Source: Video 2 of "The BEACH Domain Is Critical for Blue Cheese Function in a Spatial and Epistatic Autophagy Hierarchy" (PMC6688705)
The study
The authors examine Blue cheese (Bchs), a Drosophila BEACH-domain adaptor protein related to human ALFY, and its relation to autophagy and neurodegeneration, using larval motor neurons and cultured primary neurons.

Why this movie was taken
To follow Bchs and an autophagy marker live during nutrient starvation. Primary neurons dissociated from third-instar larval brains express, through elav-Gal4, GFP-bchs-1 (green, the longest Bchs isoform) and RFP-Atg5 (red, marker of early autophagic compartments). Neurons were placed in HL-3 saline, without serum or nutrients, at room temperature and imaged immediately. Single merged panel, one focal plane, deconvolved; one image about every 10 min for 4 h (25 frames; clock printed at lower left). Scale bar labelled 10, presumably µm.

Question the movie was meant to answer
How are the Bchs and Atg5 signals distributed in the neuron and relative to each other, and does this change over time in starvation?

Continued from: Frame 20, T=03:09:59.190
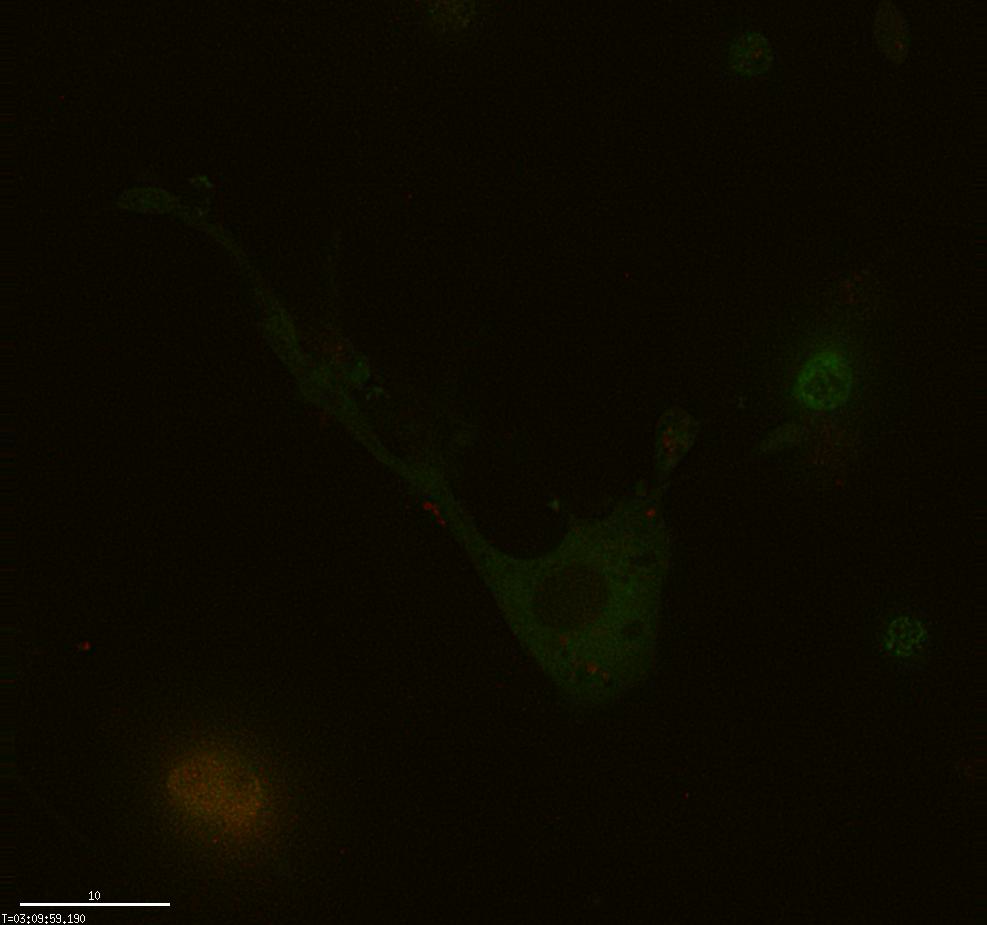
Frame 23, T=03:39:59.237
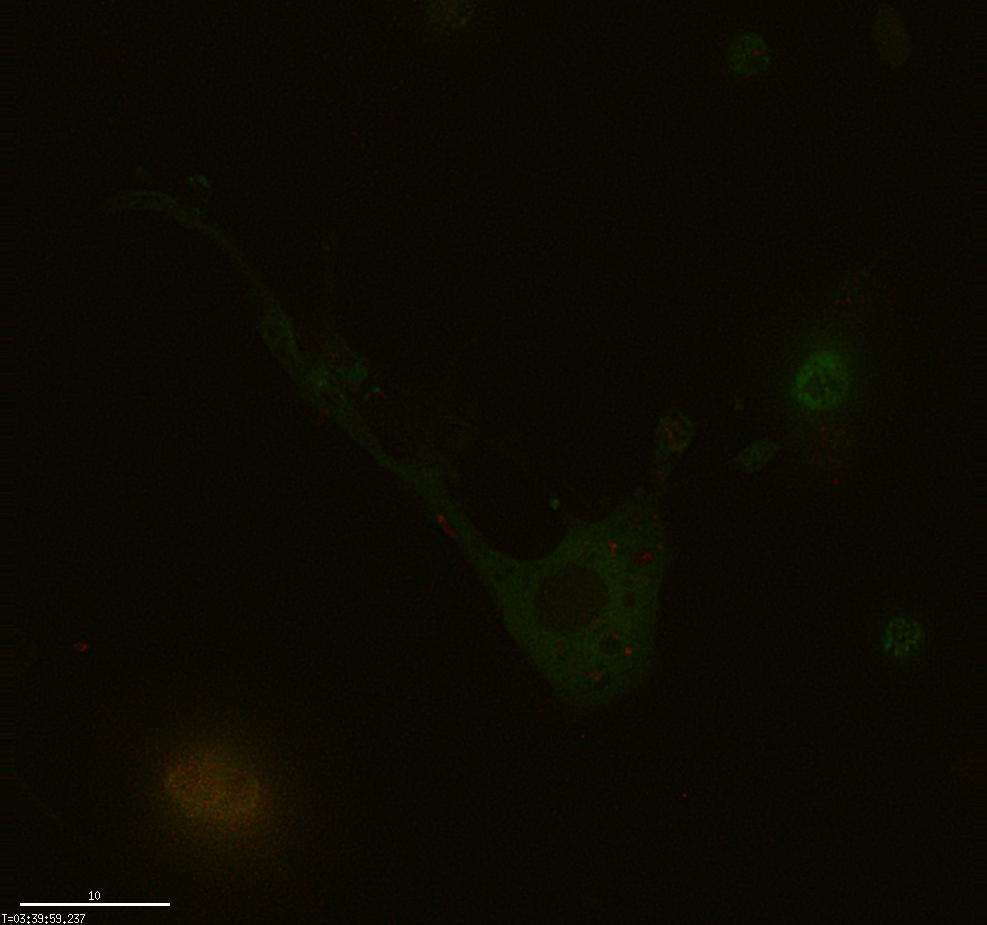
By 220 minutes, the neuron has again gathered Atg5 at its vacuoles while Bchs stays cytosolic, without rims or lasting peaks. Atg5 spots in the soma recover from three or four to between six and ten. From 200 minutes on, some sit between the nucleus and the base of the swelling, and one patch overlies a Bchs-excluding vacuole that looked empty at 190. The patch is there in all three images, and Bchs beneath it falls to about 25-45% of its surroundings. The contact resembles the one near the nucleus at 110 to 130 minutes, so Atg5 seems to occupy such vacuoles repeatedly. RFP-Atg5 may be reaching an autolysosome, where RFP would survive acid and proteases, but membrane just above or below the vacuole could look the same.

Toward the far end, several dark vacuoles are visible by 210, and at 220 a bright Atg5 spot lies next to a prominent one. Swelling, fusion or refocusing could explain this.

The neurite chain reduces to a bright spot with a tail at its outer end, then to a rod at its inner end, about 1 µm nearer the soma. Both places were occupied by the chain at 200, so different members brightening and fading explains this as well as transport. An Atg5 spot reappears at the soma edge at 200 but is gone by 210, so the earlier disappearance there was not clearly final.

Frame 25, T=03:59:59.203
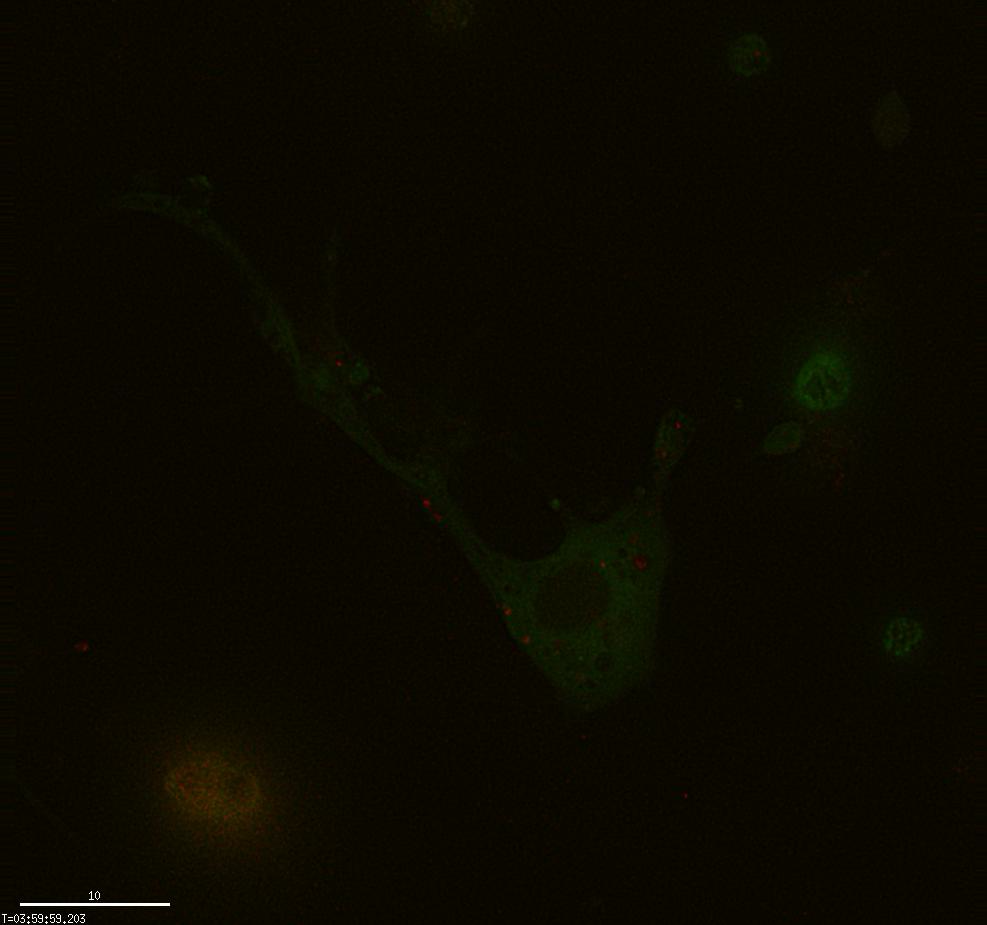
As four hours of starvation end, the neuron still holds Bchs in its cytosol and Atg5 on separate, changing compartments. The Atg5 patch over the vacuole between the nucleus and the swelling persists throughout, now about 40 minutes, and fills a rounded profile about 1 µm across by 240. This strengthens the idea that RFP-Atg5 accumulates inside a degradative vacuole, though proof needs a lysosomal marker.

Other contacts are brief: bright Atg5 by the far-end vacuole is gone at 230, while the vacuole remains. Two spots then appear at the soma edge facing the longer neurite, so this region again gains Atg5. The neurite rod compacts, then becomes two spots: one stays near its place and the other lies over 1 µm farther from the soma, where Atg5 had sat before. This fits a small cluster whose members brighten and fade better than steady retrograde transport. Atg5 spots in the swelling are briefly numerous, then fewer.

Bchs forms no clear rims or lasting peaks on Atg5 in the soma. The soma ends with three to seven Atg5 spots per image, against roughly thirteen to twenty in the first hour. Starvation therefore produced no visible rise here, but the focal plane changed at about 70 minutes, so the fall cannot be called a loss of phagophores. Brief encounters between images, or above or below the plane, would be missed.

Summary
Bchs stayed cytosolic in this neuron through about four hours of probable starvation, while Atg5 compartments were continually rearranged and became fewer in view. From time zero, GFP-Bchs filled the soma and neurites, weaker in the nucleus, and RFP-Atg5 marked roughly fifteen spots and rods, probably basal or overexpression-related. In other cells, Atg5 helps lipidate Atg8/LC3 on growing phagophores and then leaves, and nutrient loss promotes this by lowering TOR activity.

Up to 70 minutes, Atg5 shifted between the nucleus, the vacuoles and the far end of the soma. A structure at the soma edge recurred at one site from 70 to 180 minutes, nearly lost at 80 and weak at 110. Atg5 covered Bchs-poor bodies repeatedly: at the far end in the first hour, and beside the nucleus at 50, at 110 to 130, and at 200 to 240 minutes. From 160 minutes, an Atg5 cluster stayed along the longer neurite, changing between chain, rod and spots. Soma Atg5 spots fell from about 13-21 per image in the first 70 minutes to about 7-13 by 80 to 150, then 1-10 afterwards. An isolated spot outside the neuron did not fade, so bleaching alone is unlikely, but a focal shift at 70 minutes was not clearly reversed and could explain the fall.

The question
The movie answers partly. Bchs is diffuse and Atg5 is punctate, and in the soma the two are separate from first frame to last. Their relation does not change steadily: Bchs forms no lasting peaks or rims on Atg5, and larger Atg5 patches often lie where Bchs is low. The exception is a speck on a fine process outside the soma, which carries both markers from 0 to 60 minutes and mainly Bchs from 70 onward. A Bchs spot beside the nucleus at 120 to 150 minutes had an Atg5 neighbour but no Atg5 peak of its own, and a bleb beside the swelling carried both clearly only at 160. Atg5 changes place and shape, but starvation cannot be named as the cause without a fed control. One neuron, one plane, overexpression and sparse sampling leave brief or weak association possible.

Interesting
First, Atg5 repeatedly covers Bchs-excluding bodies, for 20 minutes at 110 to 130 and 40 minutes at 200 to 240, with Bchs at about 25-45% of its surroundings. Small dark vacuoles also look more numerous from 190. This could mean delivery to autolysosomes and endolysosomal swelling. I am fairly sure of the contact, less of the interpretation. Lamp1 or LysoTracker with z-stacks would test it, and bafilomycin would test dependence on acidification.

Second, Atg5 repeatedly occupies the soma edge and longer neurite, returning after gaps to within about 1 µm. These may be preferred assembly sites, long-lived overexpressed aggregates, or material outside the neuron, since a similar spot lies away from it throughout. Confidence is low to moderate. Faster imaging with Atg8, a membrane marker and endogenously tagged Atg5 would separate these.

Third, the double-labelled speck stays in place but loses most Atg5 signal between 60 and 80 minutes while keeping Bchs. Atg5 release from a shared compartment is possible, but the loss coincides with the focal shift, and debris is not excluded. Confidence is low; z-stacks, ubiquitin/Ref(2)P labelling and correlative electron microscopy would help.

